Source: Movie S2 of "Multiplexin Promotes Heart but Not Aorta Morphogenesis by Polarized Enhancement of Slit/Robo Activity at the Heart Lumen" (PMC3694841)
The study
The authors ask what shapes the heart tube of Drosophila, and test the role of Multiplexin (Mp), an extracellular matrix protein related to vertebrate collagen XV/XVIII, in embryos and in adult hearts.

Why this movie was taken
It is part of the measurements of heart function in adult flies. It shows the heart of a live adult female, 1–2 weeks old, homozygous for an mp mutation (the mutant allele listed in the methods is dmpΔN4-11). Movie S1 is the wild-type counterpart. Flies were dissected to expose the beating heart and filmed by light microscopy with a high-speed EM-CCD camera. The image is greyscale with no fluorescent marker. There is one panel, with black bands above and below; the "iSkysoft" logo is a video software watermark. The caption says the movie represents 30 s, but the file has only 213 frames, so the real frame interval is uncertain. No clock or scale bar is visible in the frames seen, and no structures are labelled.

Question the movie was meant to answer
How do the heart walls move during beating in an adult fly without normal Mp?

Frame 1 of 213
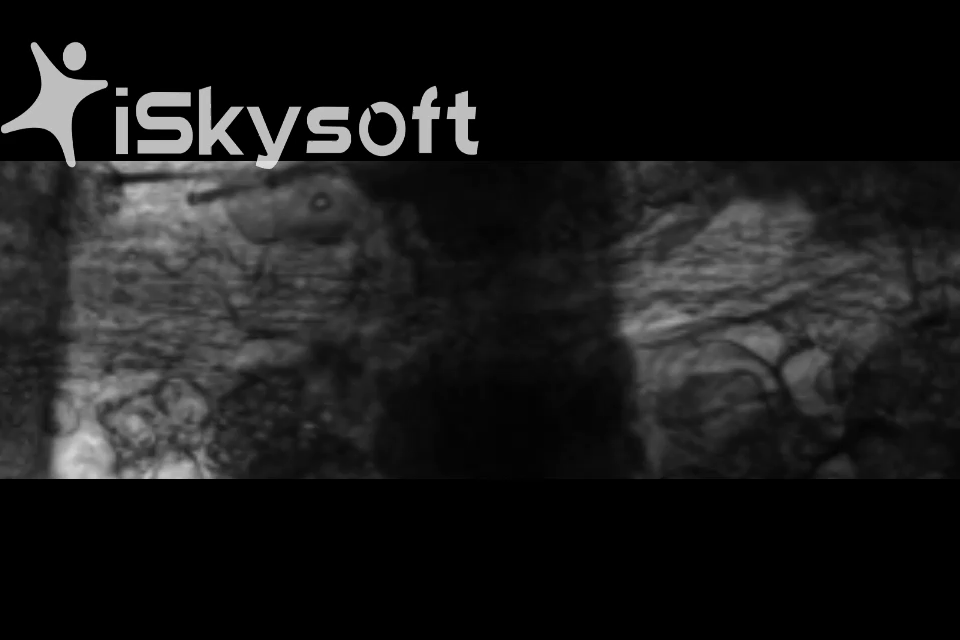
The fly heart is a muscular tube under the dorsal abdominal cuticle, and here it probably runs lengthwise across the field. The fine parallel striations in the two lit regions fit its muscle fibres, probably including the longitudinal layer that adult flies carry beneath the tube. The dark block between them is most likely pigmented tergite blocking transmitted light, so the wall is hidden there. The smooth, rounded cell beside the tube, with a ring-like nucleus, could be a pericardial nephrocyte; the granular and lobed tissue along the other flank is probably fat body.

In adult flies, cardiomyocytes fire myogenically. Their circular myofibrils shorten to narrow the lumen and drive hemolymph, then the wall relaxes and the tube refills, aided by elastic recoil and by its matrix and alary muscle attachments. Mp belongs to that matrix. Its loss could alter the tube's built dimensions, its wall mechanics, or both, and the movie tests how such a wall moves.

The mutant heart has formed recognisable, broadly aligned muscle, so lack of normal Mp has not abolished its organisation. The wall edges are indistinct, and one still image cannot show whether the heart is contracted or relaxed, or whether its width is abnormal.

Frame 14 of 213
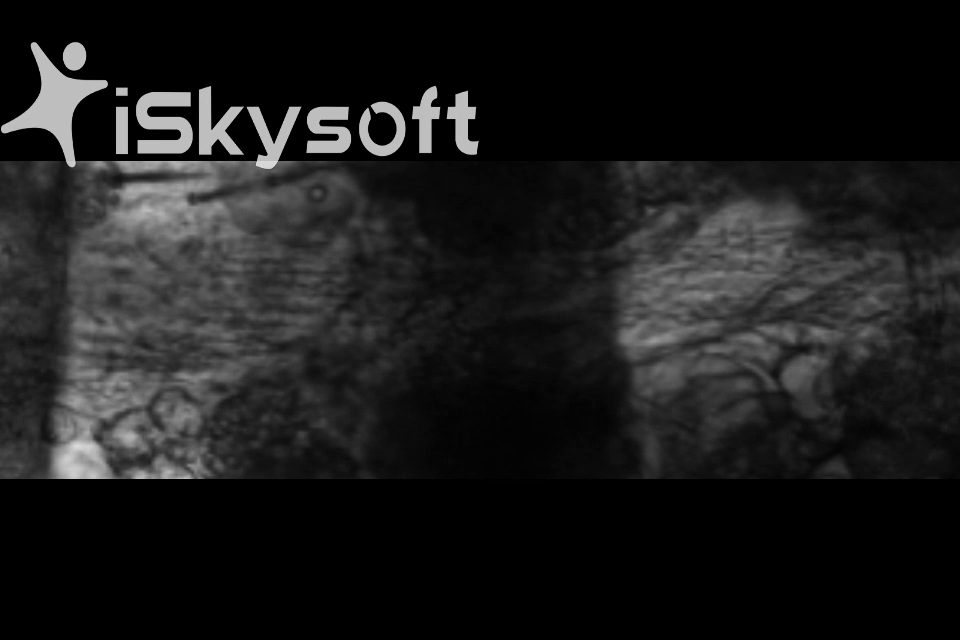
The mutant heart is relaxing and refilling. Its flanks spread apart: the presumed nephrocyte shifts outward on one side, while the lobed tissue on the other is pushed the opposite way. Striated wall also spreads over pale gaps beside the tube in both lit regions, so the two stretches relax at nearly the same time, at this sampling. Frame 1, which I could not stage before, was therefore still strongly narrowed, either contracted or already part-way through relaxation.

The crooked dark lines crossing the tube in frame 1 fade as it widens. They could be folds in the shortened wall being pulled flat, or the edges of an ostium or internal valve changing position. Most of the widening happens by about frame 5; movement then slows, the lobed tissue trailing the nephrocyte, and the wall is nearly still from frame 10 to 14. That course fits cardiomyocytes releasing tension, with stretched attachments and matrix recoiling to open the tube, followed by a diastolic rest. Without normal Mp, this wall can still reopen. Whether it opens as far as wild type cannot be judged here.

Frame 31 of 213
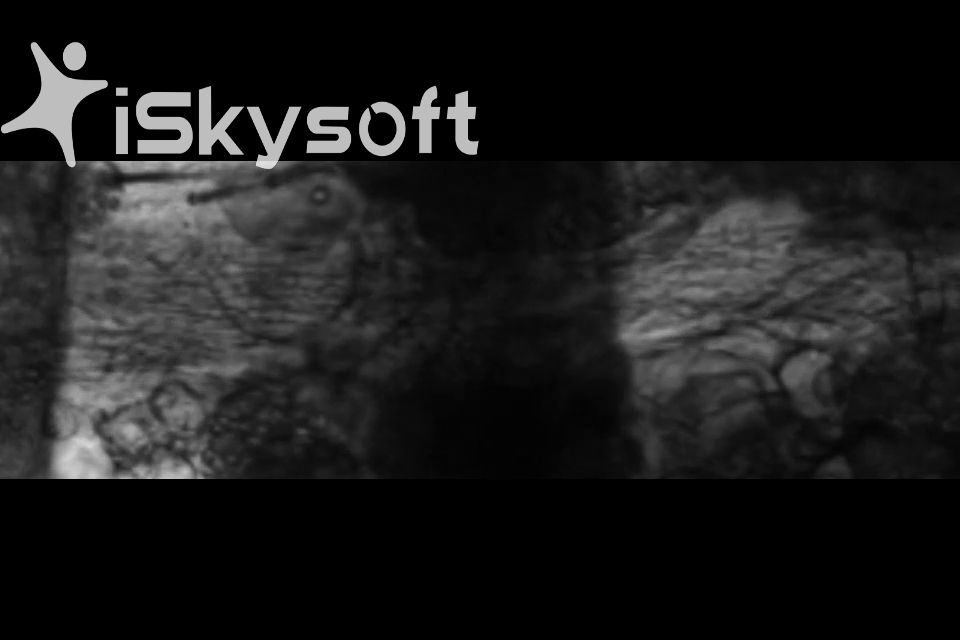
The mutant heart completes a rest, a contraction and most of another relaxation. The wall is still wide at frame 23 and narrows mainly over frames 24–25, a fast onset that fits an action potential triggering calcium release and myofibril shortening. The presumed nephrocyte and the lobed tissue are drawn toward each other, and a pale gap opens beside the wall. At frame 24 the stretch beside the nephrocyte is already more than half narrowed, while the other has barely begun; it follows by 25. Excitation therefore probably spreads from the first stretch to the second with a lag of about one frame or less.

Contraction is mostly held at frame 28, and both stretches then loosen together; by 31 the flanks have largely moved back out. Without normal Mp, this heart can still contract and recoil, although the uncertain frame interval prevents a rate estimate.

A notch indents the wall edge beside the nephrocyte while tension is held, and at frame 31 a long crooked line crosses the already widened wall. Wall folds could explain these, but so could the edges of an ostium or internal valve. Frame 1, with about three quarters of this narrowing left, was early relaxation.

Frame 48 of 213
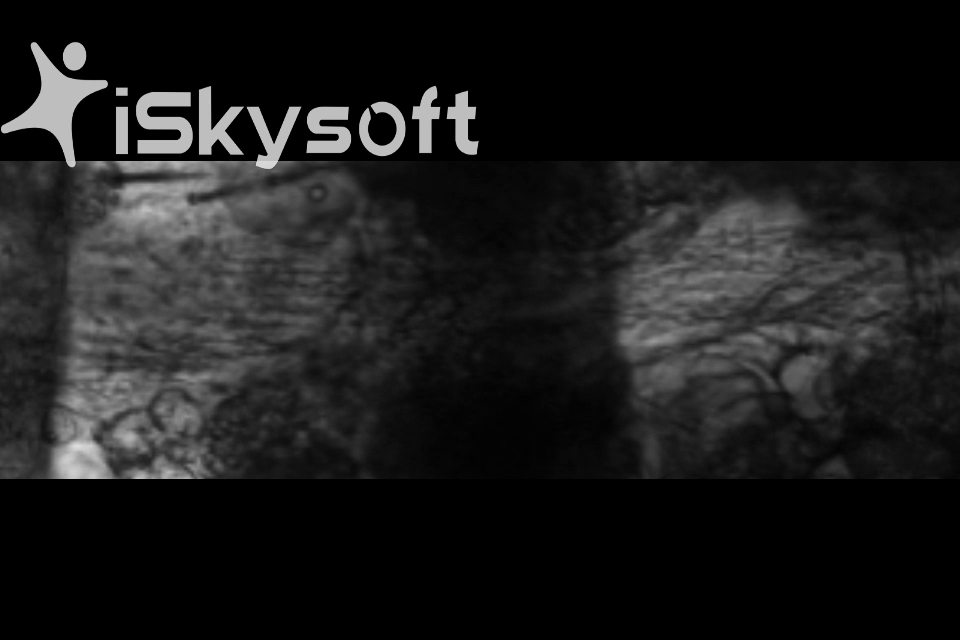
The mutant heart finishes refilling and settles into diastole. From frame 31 to about 39 the presumed nephrocyte covers roughly the last fifth of its outward movement and the lobed tissue the last third, so the lobed flank relaxes more slowly. The wall then barely moves from frame 39 to 48, and no contraction appears at this sampling. The cardiomyocytes have probably cleared most of their calcium and released their cross-bridges, with the wall held open by passive tension in its matrix and attachments until the next pacemaker impulse.

The crooked line breaks up and largely disappears by about frame 37, while the lobed flank makes this last movement. Slack wall being pulled taut would explain this, but so would ostial or valve flaps changing position or leaving focus.

This second quiet phase shows that the mutant can hold a stable diastole between beats; whether its length is regular awaits the next contraction.

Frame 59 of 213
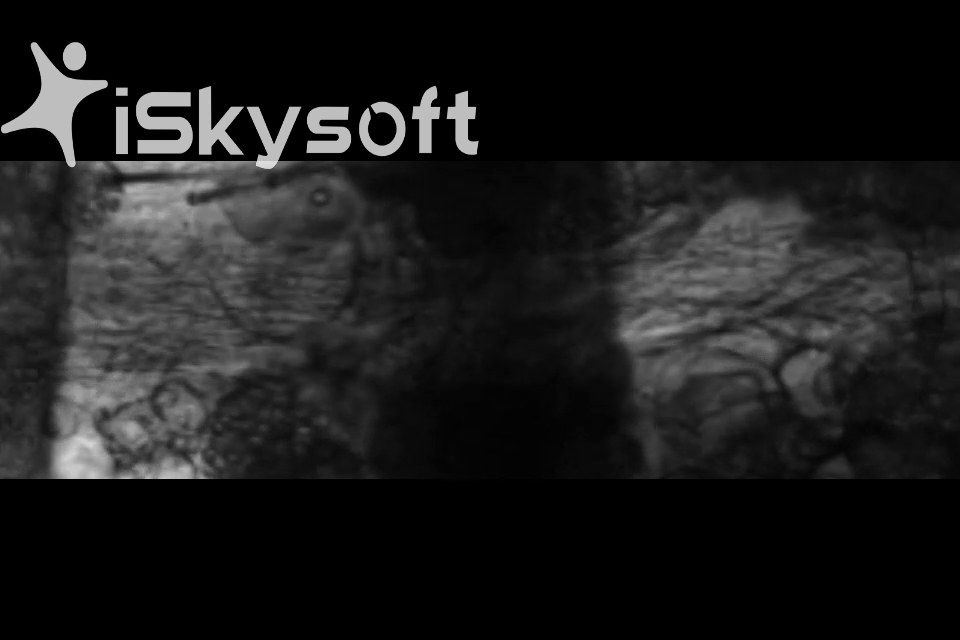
The mutant heart beats again after its rest: it contracts and then relaxes most of the way. The wall stays wide through frame 50. At 52 only the stretch beside the presumed nephrocyte has begun to draw in, about a fifth of the way; by 53 it is clearly narrowed and the second stretch is following. This repeats the order of the previous beat, as expected if excitation is conducted from the first stretch to the second. Both are narrowest around frame 55, still largely hold at 57, and have mostly reopened by 59. This onset comes about 28 or 29 frames after the last, and frame 1 fits the same spacing, so the myogenic pacemaker looks regular over these few beats.

A notch runs inward from the wall edge beside the nephrocyte at frame 53, with a short line deeper in the tube, at the same site as in the last contraction. This return favours a fixed structure, probably an ostium or internal valve whose flaps shift as pressure changes, although a recurrent fold in the shortened wall remains possible.

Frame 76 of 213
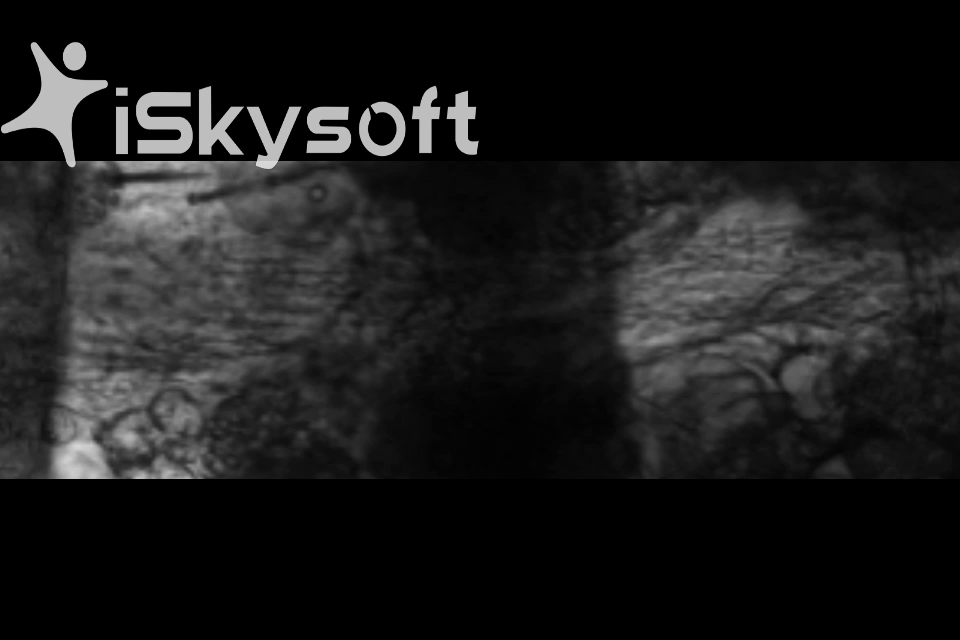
The mutant heart completes its refilling and enters another diastole. At frame 59 the presumed nephrocyte still has nearly a third of its outward path to travel and the lobed tissue about two fifths; the nephrocyte is almost at rest by 65, the lobed tissue by about 69. The other stretch is back near its resting shape by 62, so the slow tail belongs mainly to the lobed flank of the first. This slowing fits a wall whose cross-bridges have largely released and whose passive recoil weakens as it nears the balance set by its matrix and attachments.

The crooked line fades at 62 and is almost gone by 65, while many neighbouring longitudinal fibres stay distinct. A general loss of focus therefore cannot explain it; the line itself probably flattens or moves out of plane, as either a valve flap or a wall fold could.

The previous relaxation followed almost the same course about 28 frames earlier, so without normal Mp this heart still reopens reproducibly. The rest is not unusually long yet: the earlier spacing predicts the next contraction near frame 80.

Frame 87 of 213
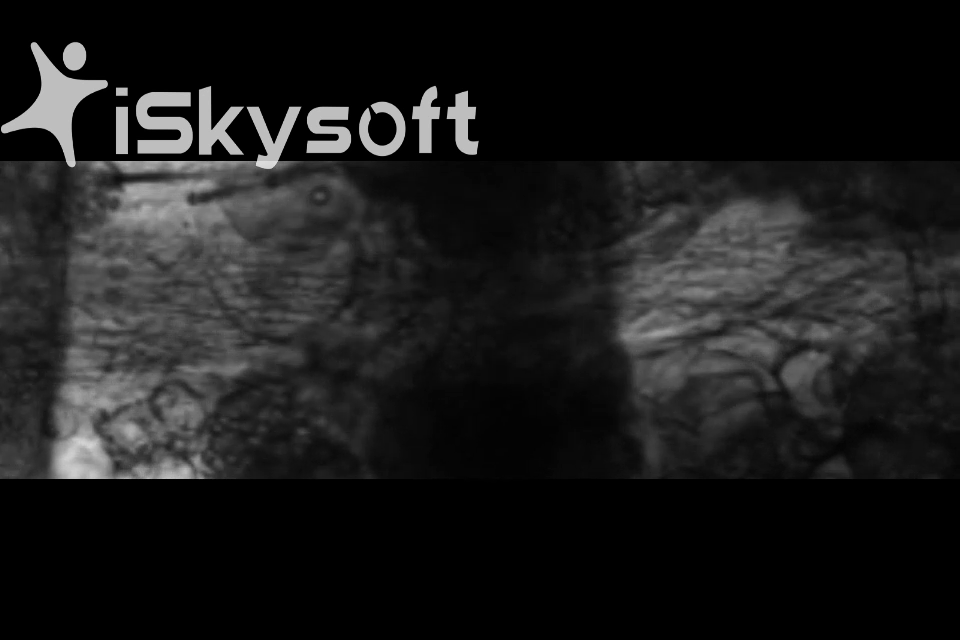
The mutant heart fires on schedule, then refills. Its wall is still wide at frame 78 but contracting by 80, about 27–28 frames after the last onset, so the pacemaker remains regular.

The stretch beside the presumed nephrocyte is about half narrowed at frame 80, when the other has barely moved; that one narrows clearly at 81, and both are narrowest around 83. The order is the same as before, so excitation probably spreads from the first stretch to the second, through gap junctions between cardiomyocytes, with a short lag. Release does not repeat the lag: both stretches begin to loosen at 84 and have given up much of their narrowing by 86. The second may therefore stay active for a slightly shorter time, or wall tension may couple the two during recoil.

The notch beside the nephrocyte is joined to the wall edge through 84, with a short line already lying deeper in the tube. From 85 the notch fades and the deeper line lengthens into a curve as the wall spreads. The notch itself therefore need not travel inward; ostial flaps changing shape or slack wall could both do this, and no flow is visible.

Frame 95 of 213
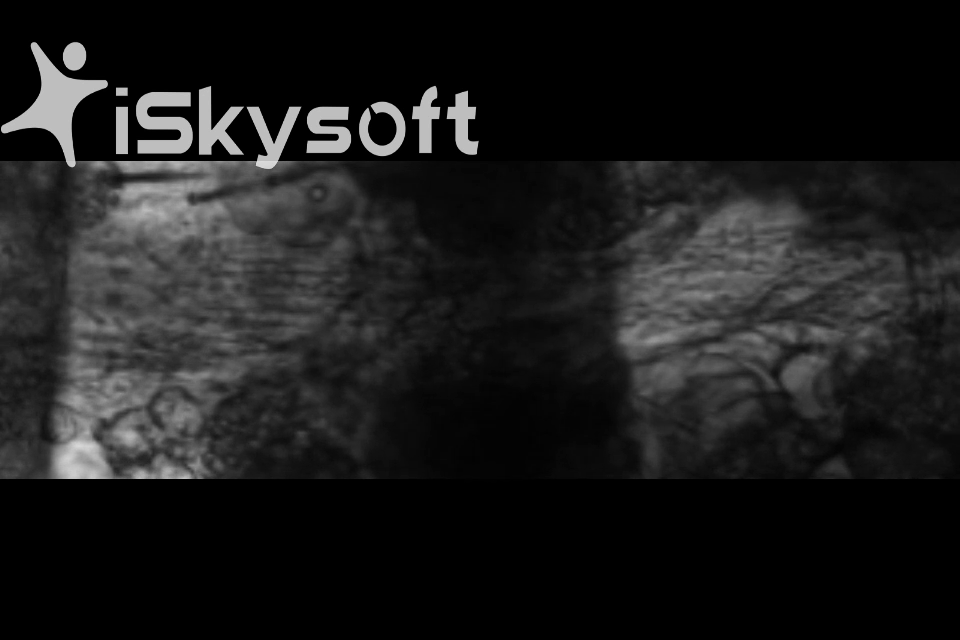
The mutant heart finishes refilling and settles into its next diastole. The presumed nephrocyte has about a fifth of its outward movement left at frame 87 and the lobed tissue about a third; nearly all of this is completed by 95. The second stretch is already near rest by about 90, so it shows no delayed or retained tension. The slow part is the lobed flank of the first stretch, where filling, passive recoil or a tug from the attached tissue could set the pace as the wall nears its balance with matrix and attachments.

The crooked line stays clear through about frame 90, weakens at 91–92 and is nearly gone by 94, while longitudinal fibres around it remain visible. It fades largely in place, without sweeping farther across the tube. Ostial flaps coming to rest or leaving the focal plane could do this, but so could a fold pulled flat.

The line disappears about 13 frames after contraction onset, as in the two previous beats, so this mutant repeats its late filling consistently.

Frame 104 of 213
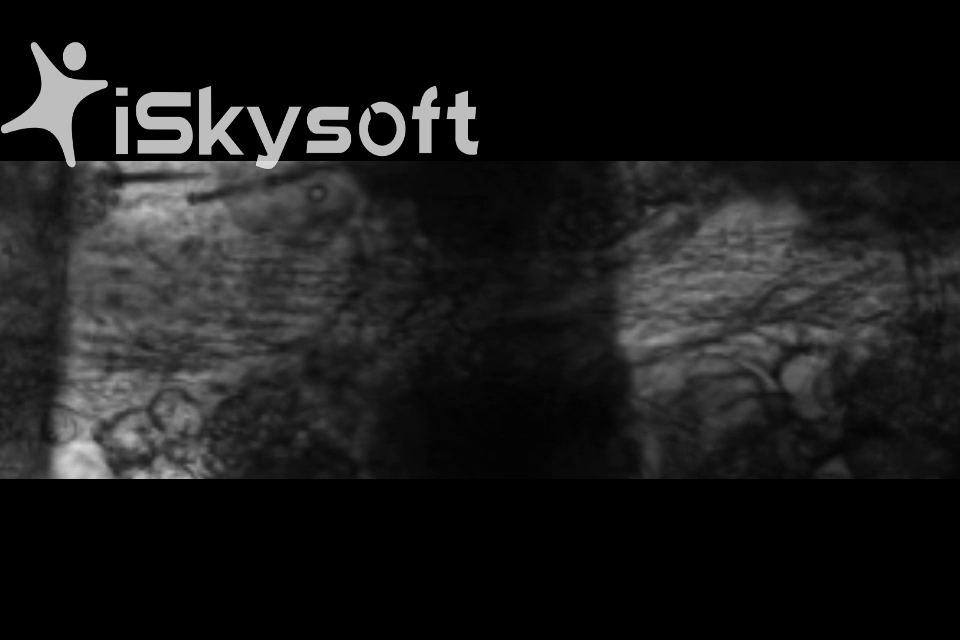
The mutant heart stays in diastole throughout this interval. The presumed nephrocyte and the striated wall in both stretches keep their positions from frame 95 to 104, and the lobed tissue only completes the last twentieth or so of its outward movement, by about frame 100. Neither stretch twitches or tightens partially, so there is no visible sign of ectopic contraction between beats.

After that the wall does not creep wider, which supports the earlier idea that filling has reached a balance with passive tension in the muscle, remaining matrix and attachments. This is probably a mild test of a wall without normal Mp, because opening the abdomen likely lowers the pressure load on the heart.

The pacemaker cells are probably drifting toward threshold, but transmitted light cannot show that before the myofibrils shorten. Only about 24 frames have passed since the last onset, so this rest is not prolonged; the earlier spacing predicts the next contraction near frame 108.

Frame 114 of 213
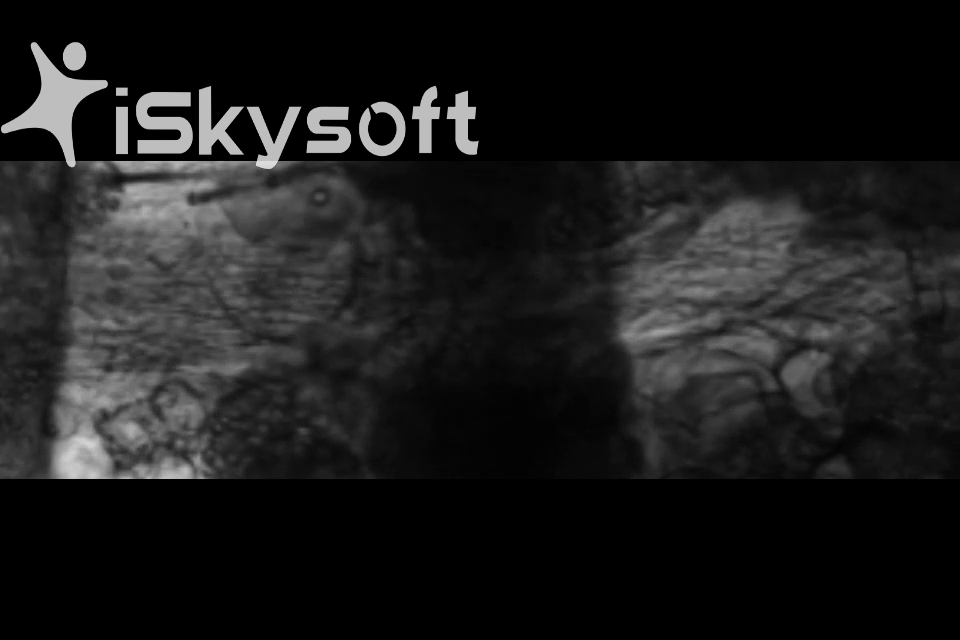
The mutant heart fires again on schedule and begins to refill. Both stretches are quiet at frame 106. By 107 the wall beside the presumed nephrocyte is drawing in, while the other stretch has hardly moved. Both are strongly narrowed at 109 and hold through 111. They then loosen together at 112 and are mostly reopened by 114. The order of onset repeats, supporting excitation spreading from the first stretch to the second, while release is again nearly simultaneous. The interval is again about 27–28 frames, so the pacemaker remains regular.

The notch stays at the wall edge while contraction is held, with a short line deeper in the tube. As tension falls after 112 the notch fades, and by 114 the deeper line is a long curve reaching well across. The arc that faces it, near the far end of the nephrocyte, is not new: similar edges showed at the start of the previous contraction. The long curve could be an ostial lip freed as lumen pressure drops, but folds in a wall that is just going slack are not excluded.

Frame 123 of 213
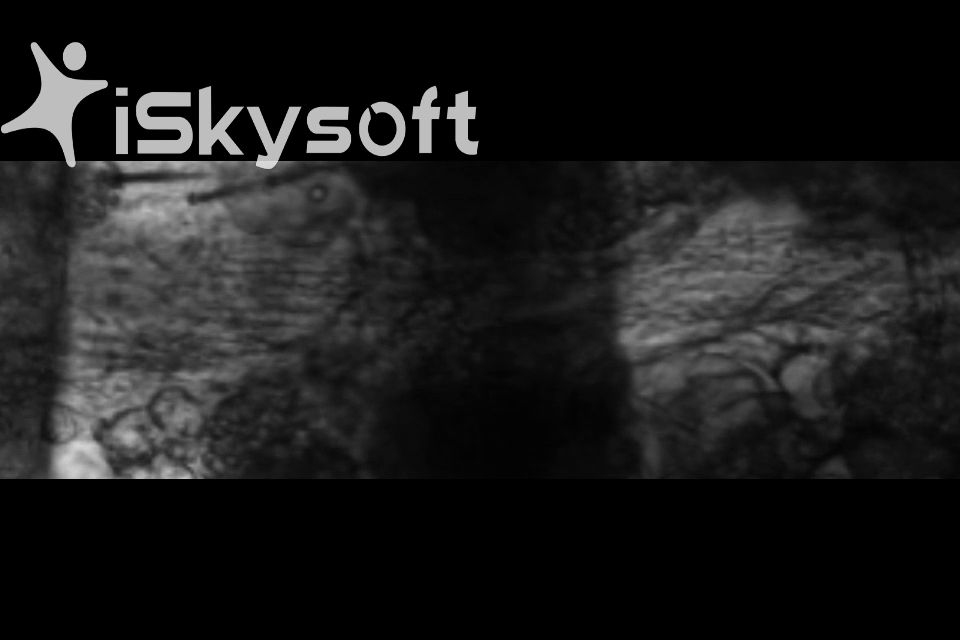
The mutant heart finishes this refilling and enters diastole again. The presumed nephrocyte completes most of its remaining outward movement by about frame 117, while the lobed tissue, with over a third left at 114 and a fifth at 117, arrives only around 123. The second stretch is back at rest by about 117, so its later onset is not followed by a later relaxation, and it shows no sign of retained tension. The slow tail is again on the lobed flank; the remaining force there is probably a weak passive pull from stretched attachments and matrix, now nearly balanced.

The long curved line stays clear at 115, weakens at 117–119 and is essentially gone by 120–121, about 13 frames after onset, as in earlier beats. A small V-shaped mark nearer the nephrocyte outlasts it and is still faintly visible at 123. The two features therefore need not be parts of one flap or fold: the long line follows the filling cycle, whereas the V may be a crease, a fibre junction or a pair of ostial lips in the wall.

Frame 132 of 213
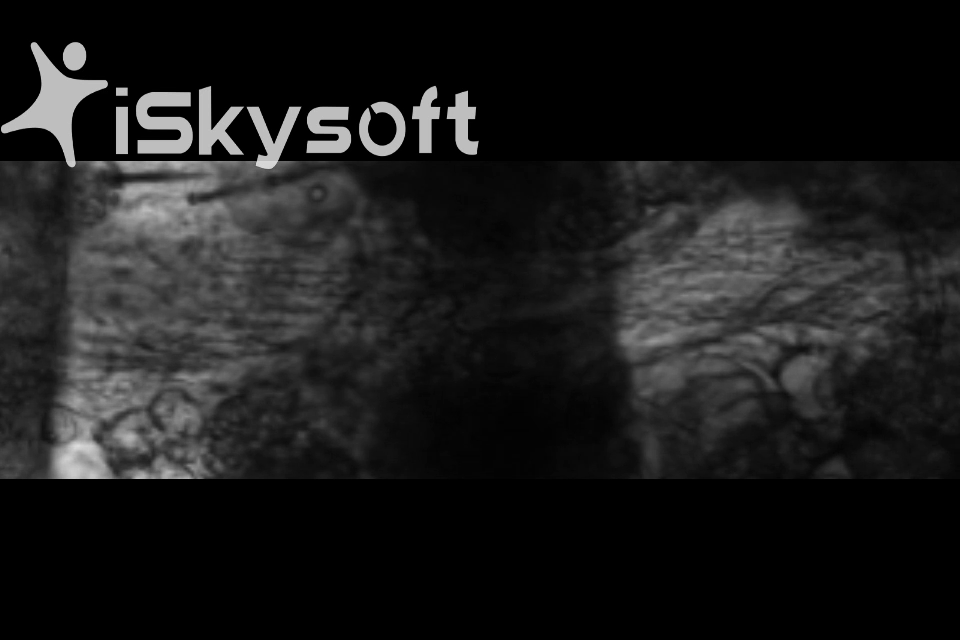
The mutant heart rests in diastole for this whole interval. The presumed nephrocyte and the striated fibres in both stretches hold their positions from frame 123 to 132, the lobed tissue completes the last twentieth or so of its outward movement, and neither stretch twitches or tightens. The quiet wall repeats the rest seen before the previous beat. This suggests that the muscle, remaining matrix and attachments settle to a stable balance after each filling, with no continuing creep that would hint at a yielding wall over this short time.

A short oblique mark near the nephrocyte, probably part of the V noted earlier, stays faintly visible in place, while the long curved line does not return. The mark therefore keeps its form once the wall is still, unlike the line that comes and goes with filling.

About 25 frames have passed since the last onset, so the rest is still of normal length for this heart; the next contraction is expected near frame 135.

